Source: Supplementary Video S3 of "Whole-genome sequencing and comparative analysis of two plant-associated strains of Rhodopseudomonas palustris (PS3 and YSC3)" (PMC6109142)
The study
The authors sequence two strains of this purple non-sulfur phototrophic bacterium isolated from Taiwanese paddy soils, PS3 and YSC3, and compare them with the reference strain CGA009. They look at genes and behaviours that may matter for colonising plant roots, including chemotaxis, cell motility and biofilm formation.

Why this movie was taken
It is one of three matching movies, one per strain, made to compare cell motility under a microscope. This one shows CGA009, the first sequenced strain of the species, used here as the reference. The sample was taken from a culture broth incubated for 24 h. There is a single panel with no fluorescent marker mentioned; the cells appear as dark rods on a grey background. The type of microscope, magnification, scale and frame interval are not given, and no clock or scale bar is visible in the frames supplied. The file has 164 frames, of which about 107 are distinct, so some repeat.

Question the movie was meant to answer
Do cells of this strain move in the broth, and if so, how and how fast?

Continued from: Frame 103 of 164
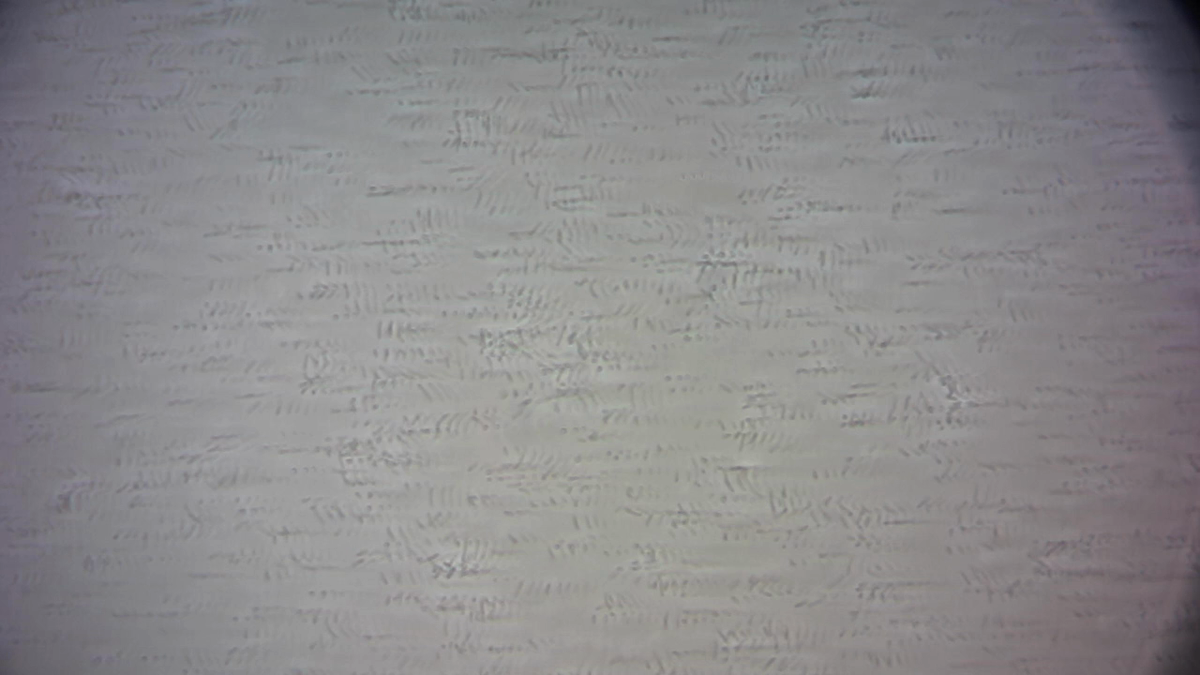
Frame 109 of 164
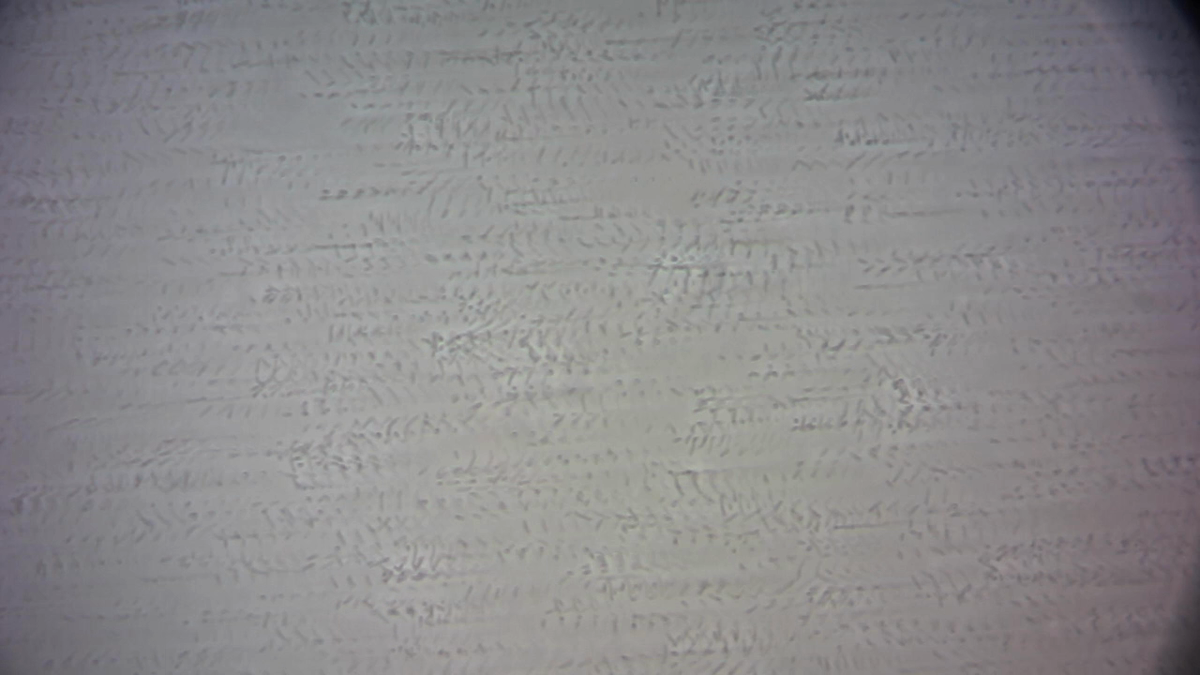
The CGA009 cells remain passengers, with no swimming I can separate from the shared shift. The star-like clusters and the rods around them move the same way by gradually increasing steps, about three cell lengths in all, while the edge of the illuminated field hardly changes. This still fits a moving slide.

A chemotactic response would be a poor explanation. In flagellated bacteria, chemotaxis biases the timing of motor switching, so even a population heading up a gradient follows scattered individual paths. Here the groups I can match keep their spacing and broadly their angles, although the blended copies could hide brief runs or small pivots.

The speeding up does not test adhesion either. Inertia is negligible for a cell this small, so a suspended rod would simply follow the fluid carried by the glass. Whether these cells have working flagella is still unresolved.

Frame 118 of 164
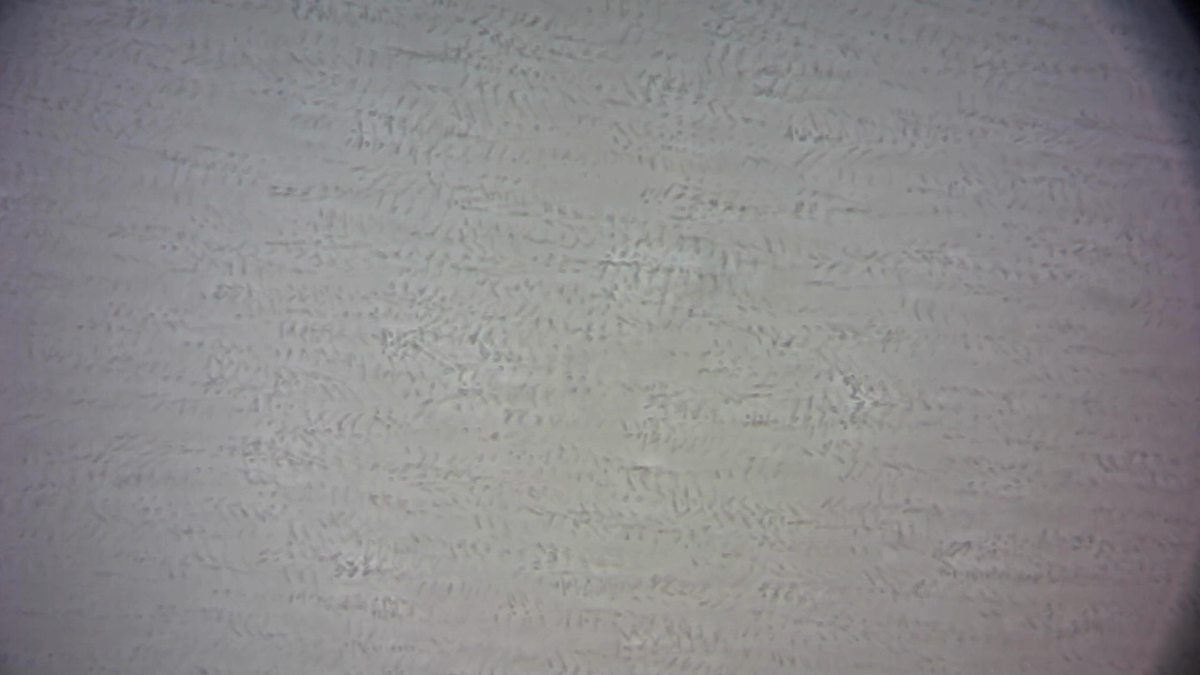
The CGA009 cells still show no swimming that stands apart from the shared shift. Clusters, V-shaped pairs and lone rods slip about three more cell lengths the same way, fastest early on and then slackening. The illuminated edge stays in place, so a moved slide remains the best explanation. The fan-like clusters keep their neighbours, and although their rods look rearranged in places, the blended copies change from step to step and could produce that without any pivoting.

The view may also be biased against swimmers. In earlier work on this species, new daughters swim before settling, so the share of swimmers should depend on how fast cells are budding. If growth has slowed by 24 h, swarmers would probably be scarce, and those present could be above this focused layer. Few or no swimmers here therefore would not mean that the strain cannot swim.

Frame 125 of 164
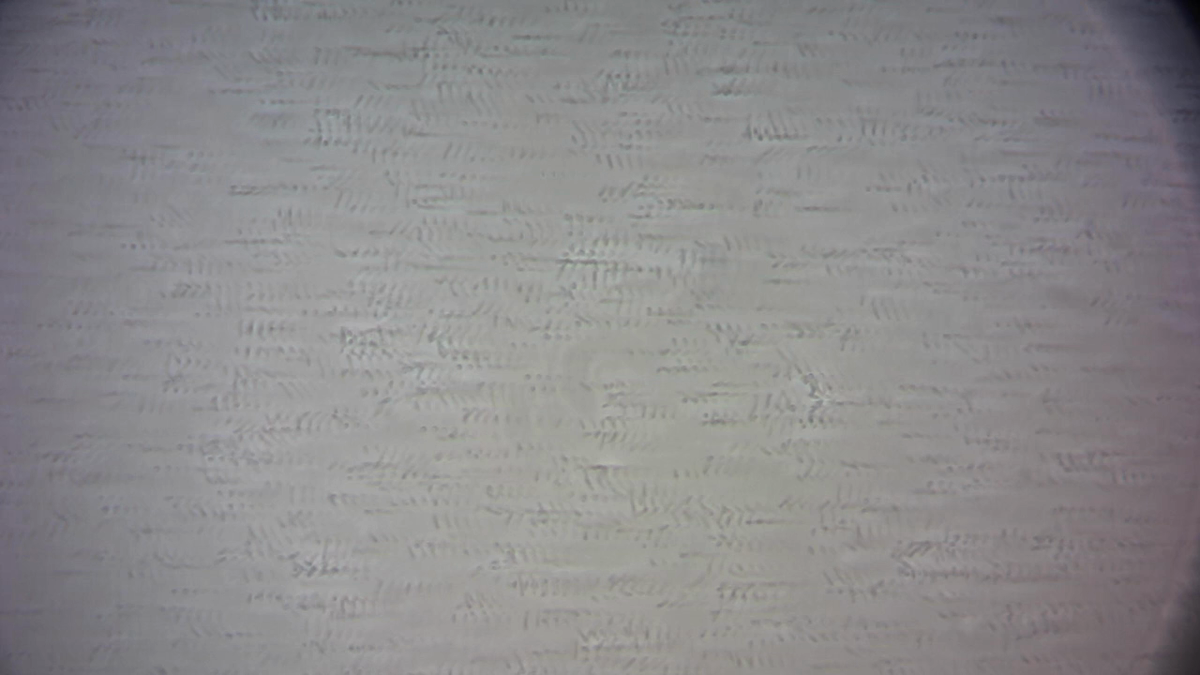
The CGA009 cells are still being carried together, and no cell shows a swimming run of its own. Clusters, V-shaped pairs and lone rods shift between two and three more cell lengths in the same direction, at a steady pace that is slower than before, while the illuminated edge stays in place. As the shared motion slackens, a cell with a working flagellar motor should become easier to pick out, because its own run would persist after its neighbours slowed. I can follow none, although the blended copies still hide small movements.

Many rows that looked fanned or crossed have become parallel copies of one rod angle, while the groups keep their neighbours. That supports the earlier reading that the apparent rearrangement came from blending, not from rods pivoting on their poles. The cells therefore show no sign of active turning, as expected if they are held against the glass, but this cannot separate firm attachment from idle or missing motors.

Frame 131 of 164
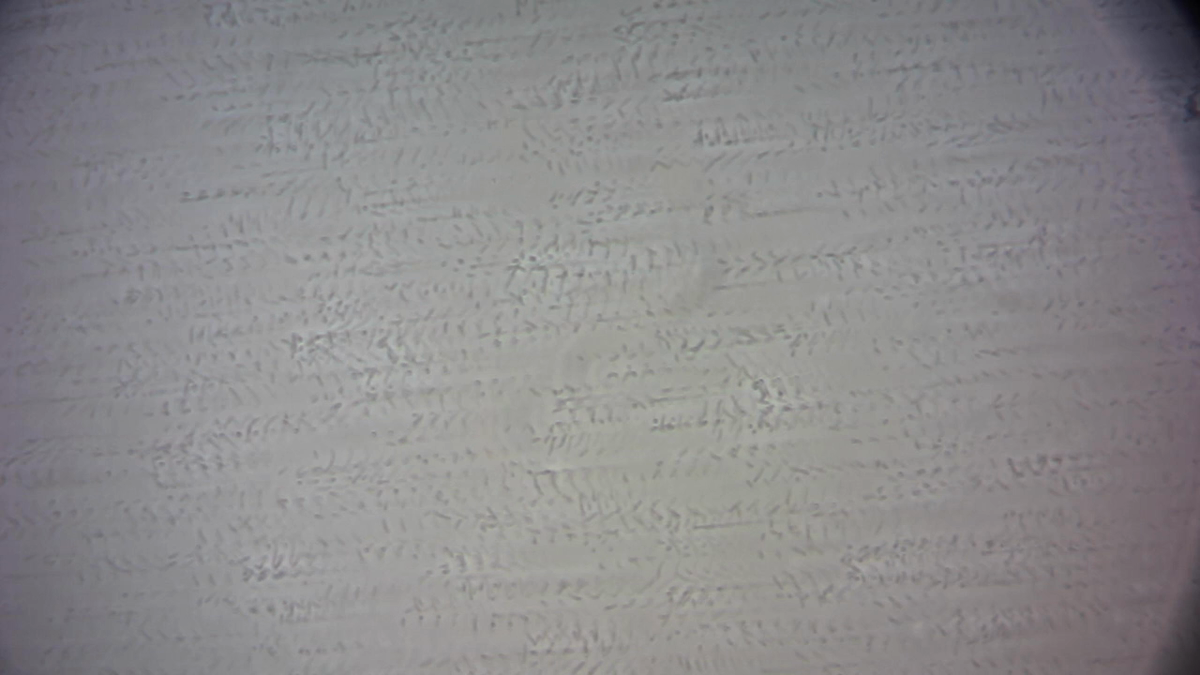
The CGA009 cells are still moved as one sheet, and none shows swimming I can separate from it. Clusters, V-shaped pairs and lone rods advance about three more cell lengths, a little faster than over the previous interval, while the illuminated edge stays in place. The rows of copies now slant slightly, in the same sense across the field, so the outside push has probably changed direction a little. Independently swimming cells would not all veer together.

Movement over glass can also come from type IV pili, which in other bacteria extend, grip and retract to drag cells along in jerks. That twitching would displace cells or small groups in different directions, so it cannot explain a shift shared by the whole layer. The clusters keep their neighbours, although blended copies could hide slight crawling or pivoting. Settled cells remain the simplest reading, and neither flagellar motors nor pili have been tested here.

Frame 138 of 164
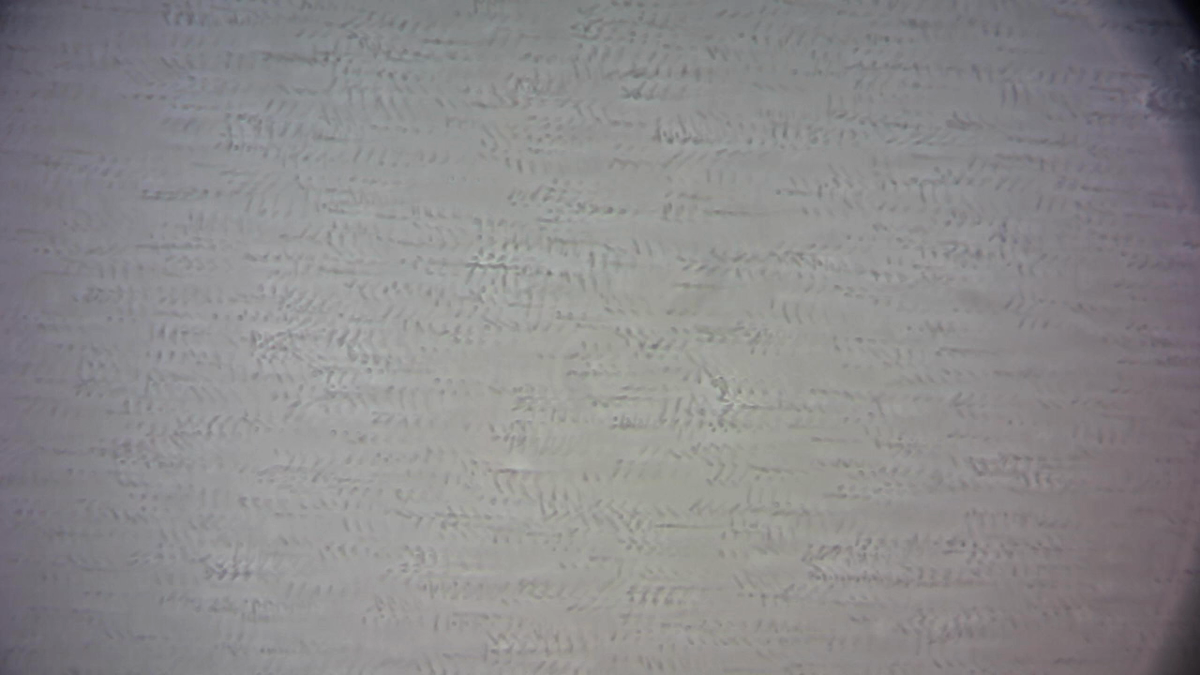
The CGA009 cells remain a passive, settled layer, with no swimming run I can separate from the shared shift. Lone rods and clusters advance between two and three cell lengths in slightly shrinking steps and keep their spacing. The slanted rows are level again, so the change in the direction of the push was brief.

The star-like clusters come through with the same members. Earlier work on this strain describes a unipolar polysaccharide, made with a set of upp genes, that is needed for polar attachment; the same genes in a related root bacterium, Bradyrhizobium, serve attachment to plant surfaces (PMC12727192). In its relatives such a polar adhesin also joins cells into rosettes. It could be what holds these clusters, but nothing here labels it, and still neighbours would look the same.

A few dark smudges near the middle of the field stay put while the cells pass them, so they lie in the optics and are not cells.

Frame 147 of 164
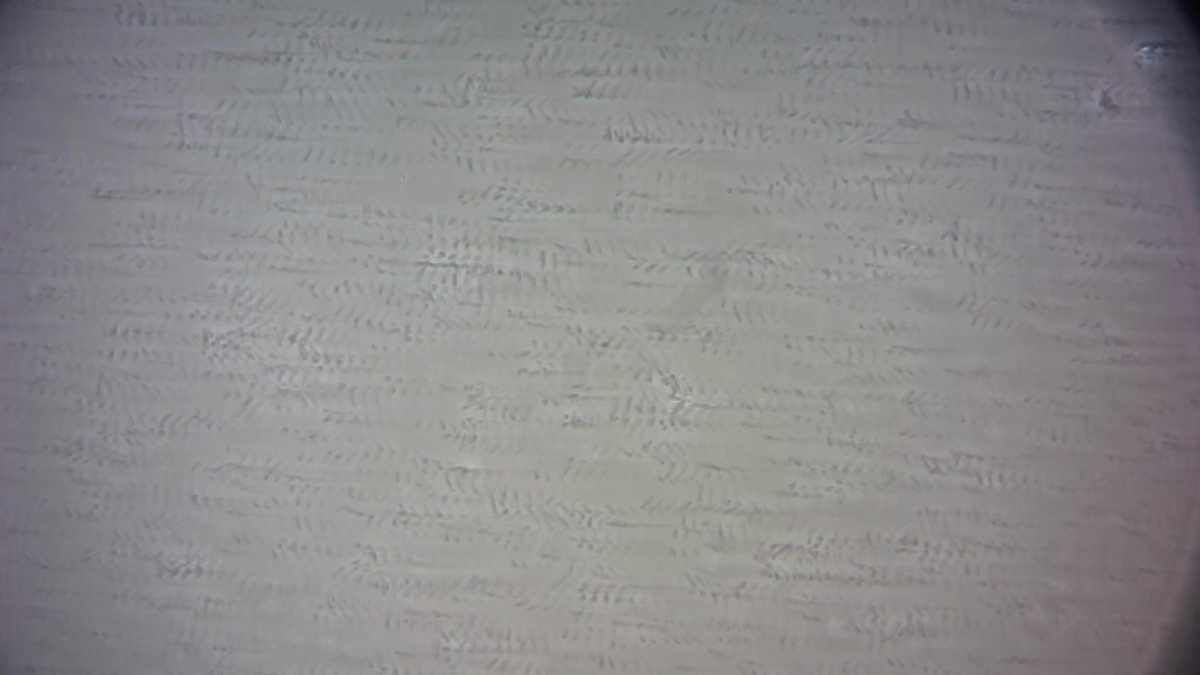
The CGA009 cells remain a passively carried layer with no separate swimming run. Clusters, V-shaped pairs and lone rods shift together by another three cell lengths, in nearly equal steps, and keep their neighbours and angles, while the illuminated edge barely moves.

If the movie runs near ordinary video rate, this shift is roughly ten cell lengths per second, within the range known for flagellated bacteria. Speed alone therefore cannot exclude swimming; the shared direction and preserved spacing do. A motor-driven cell at such a speed should leave its group by several cell lengths here, although blending could fade a faster one. The two conspicuous bodies near the edge travel with the cells, so they belong to the sample, perhaps as dense aggregates or medium debris.

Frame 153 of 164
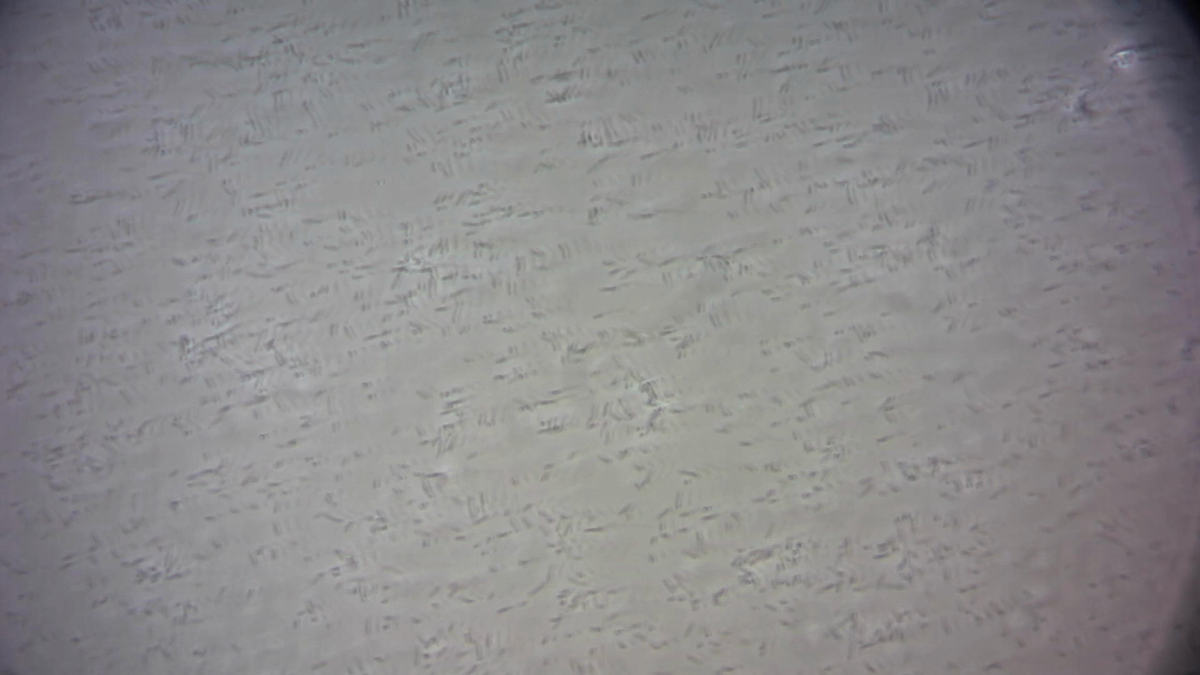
The CGA009 cells are losing their shared movement together, and no swimmer is revealed as it slackens. Lone rods, V-shaped pairs and clusters shift about two cell lengths in the same direction, less than over the previous interval. Their long rows shorten to a few copies, so single rods can be told apart again. A flagellated cell should keep its own speed when the slide slows, but I can follow none that outruns or leaves its neighbours.

In other flagellated bacteria, cells swimming close to glass are often drawn into circling paths, because the rotating flagellum and the counter-rotating body drag against the surface. I see no such arcs; the slight slant of many rows runs the same way across the field, so it probably comes from the slide's movement. The clusters keep their neighbours, which still fits a settled layer. The remaining copies could hide small pivots, and whether the motors are idle or absent stays unresolved.

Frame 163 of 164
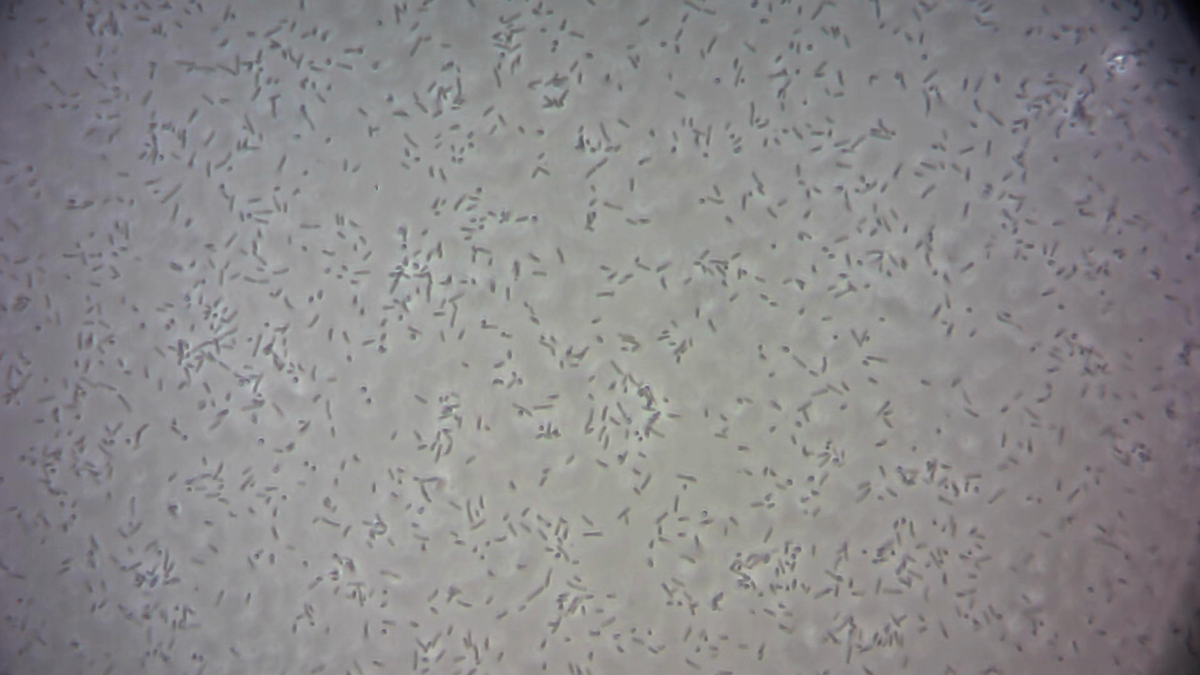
The CGA009 cells come to rest together and show themselves again as a settled layer, with no swimmer among them. Their shared shift had almost ended before this interval: rods, V-shaped pairs and clusters hardly change place while the older copies fade and single cells sharpen. The last note's short rows were therefore partly leftover images, not continuing travel.

With the blending gone, the motility test is cleaner. A swimming cell should leave its neighbours, and a freely suspended rod should begin to turn by Brownian motion, yet the cells I can match keep both place and angle. The wait is brief, so this supports attachment without proving it. The slide has also brought in partly new ground with similar lone rods and clusters, so stillness is not peculiar to the first patch.

For this strain at 24 h, the movie shows no active motility in the focused layer, so no swimming speed can be given. Firm adhesion, idle motors, missing flagella, or swimmers above the focal plane all remain possible.

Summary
R. palustris CGA009 can, from earlier work, alternate between swimming, flagellated daughters and sessile cells that stick by one pole. At this 24 h sample the layer in focus behaves as settlers. About 1,200 rods, V-shaped pairs and cluster members keep their places and angles from frame 1 to about 47, with only a handful of exceptions: one lone rod rocks through about fifteen degrees, a few others sway slightly, and at least one pale, out-of-focus body wanders slowly. From about frame 49 to 65 the whole layer trembles by about an eighth of a rod length. From about frame 67 to 153 the population travels together in one direction, most likely because the slide was moved, since the edge of the illuminated field stays fixed. Blending of successive images turns each rod into a row of copies. By frame 163 the cells are at rest and sharp again.

Comparing the ends is a good test. Nearly all the rods (about 98%) in the ground visible at both frame 1 and the end reappear about thirty rod lengths away, with the same neighbours and angles. The matching movies of PS3 and YSC3 are the better control: over a similar run of frames, dozens of their cells swim one to several cell lengths, often in curves, and most of the others jiggle or turn. The CGA009 cells are therefore not just without swimming; they lack even the Brownian turning of free cells. They are probably attached to the glass, or pinned in a very thin film, though nothing shown identifies an adhesin or the state of the motors.

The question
The movie answers partly. I saw no cell swimming under its own power, so I can give neither a mode nor a speed of swimming, in clear contrast to the two sister strains. The steady frames (1 to about 47, and 163) and the preserved groups between the ends show this best. Frames 67 to 153 show strong movement, but its shared direction makes it passive, and it must not be scored as motility; blending there could also hide brief swimming. The result does not show that CGA009 is non-motile: cells may be stuck, pinned, have idle motors or lack flagella. Swimmers well above the focal plane remain possible, but out-of-focus movement is common in the sister-strain movies and almost absent here, so few can be close to this layer. Because the CGA009 field is also more crowded, a difference in the mount or the culture could contribute. Without a scale or frame interval, no absolute speed can be measured.

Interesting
First, star-like clusters keep their members throughout. They may be rosettes joined by the unipolar polysaccharide whose upp genes are known in this strain (PMC12727192). I am confident that they are stable, but unsure that they are pole-to-pole. A lectin stain for the polysaccharide, and a mutant unable to make it, would test this.

Second, CGA009 is almost motionless where PS3 and YSC3 swim and jiggle. The reference strain may adhere firmly by 24 h, which could matter for biofilm formation, or its cells may be trapped under the coverslip. I am very confident of the stillness, much less so of the cause. A chamber of fixed depth, non-stick glass, gentle flow and flagellar staining, used alike for all three strains, would separate adhesion and pinning from missing or idle motors.

Third, the few cells that rock or sway stand out among still neighbours. They may be held loosely or by one pole while most cells are held along their length, or be cells just arriving or loosening; my confidence is low. Dot-like cells could likewise be rods standing on one pole, or newborn daughters. Focus stacks with a membrane dye, plus hours of time-lapse, would show which, and whether daughters leave as swimmers.

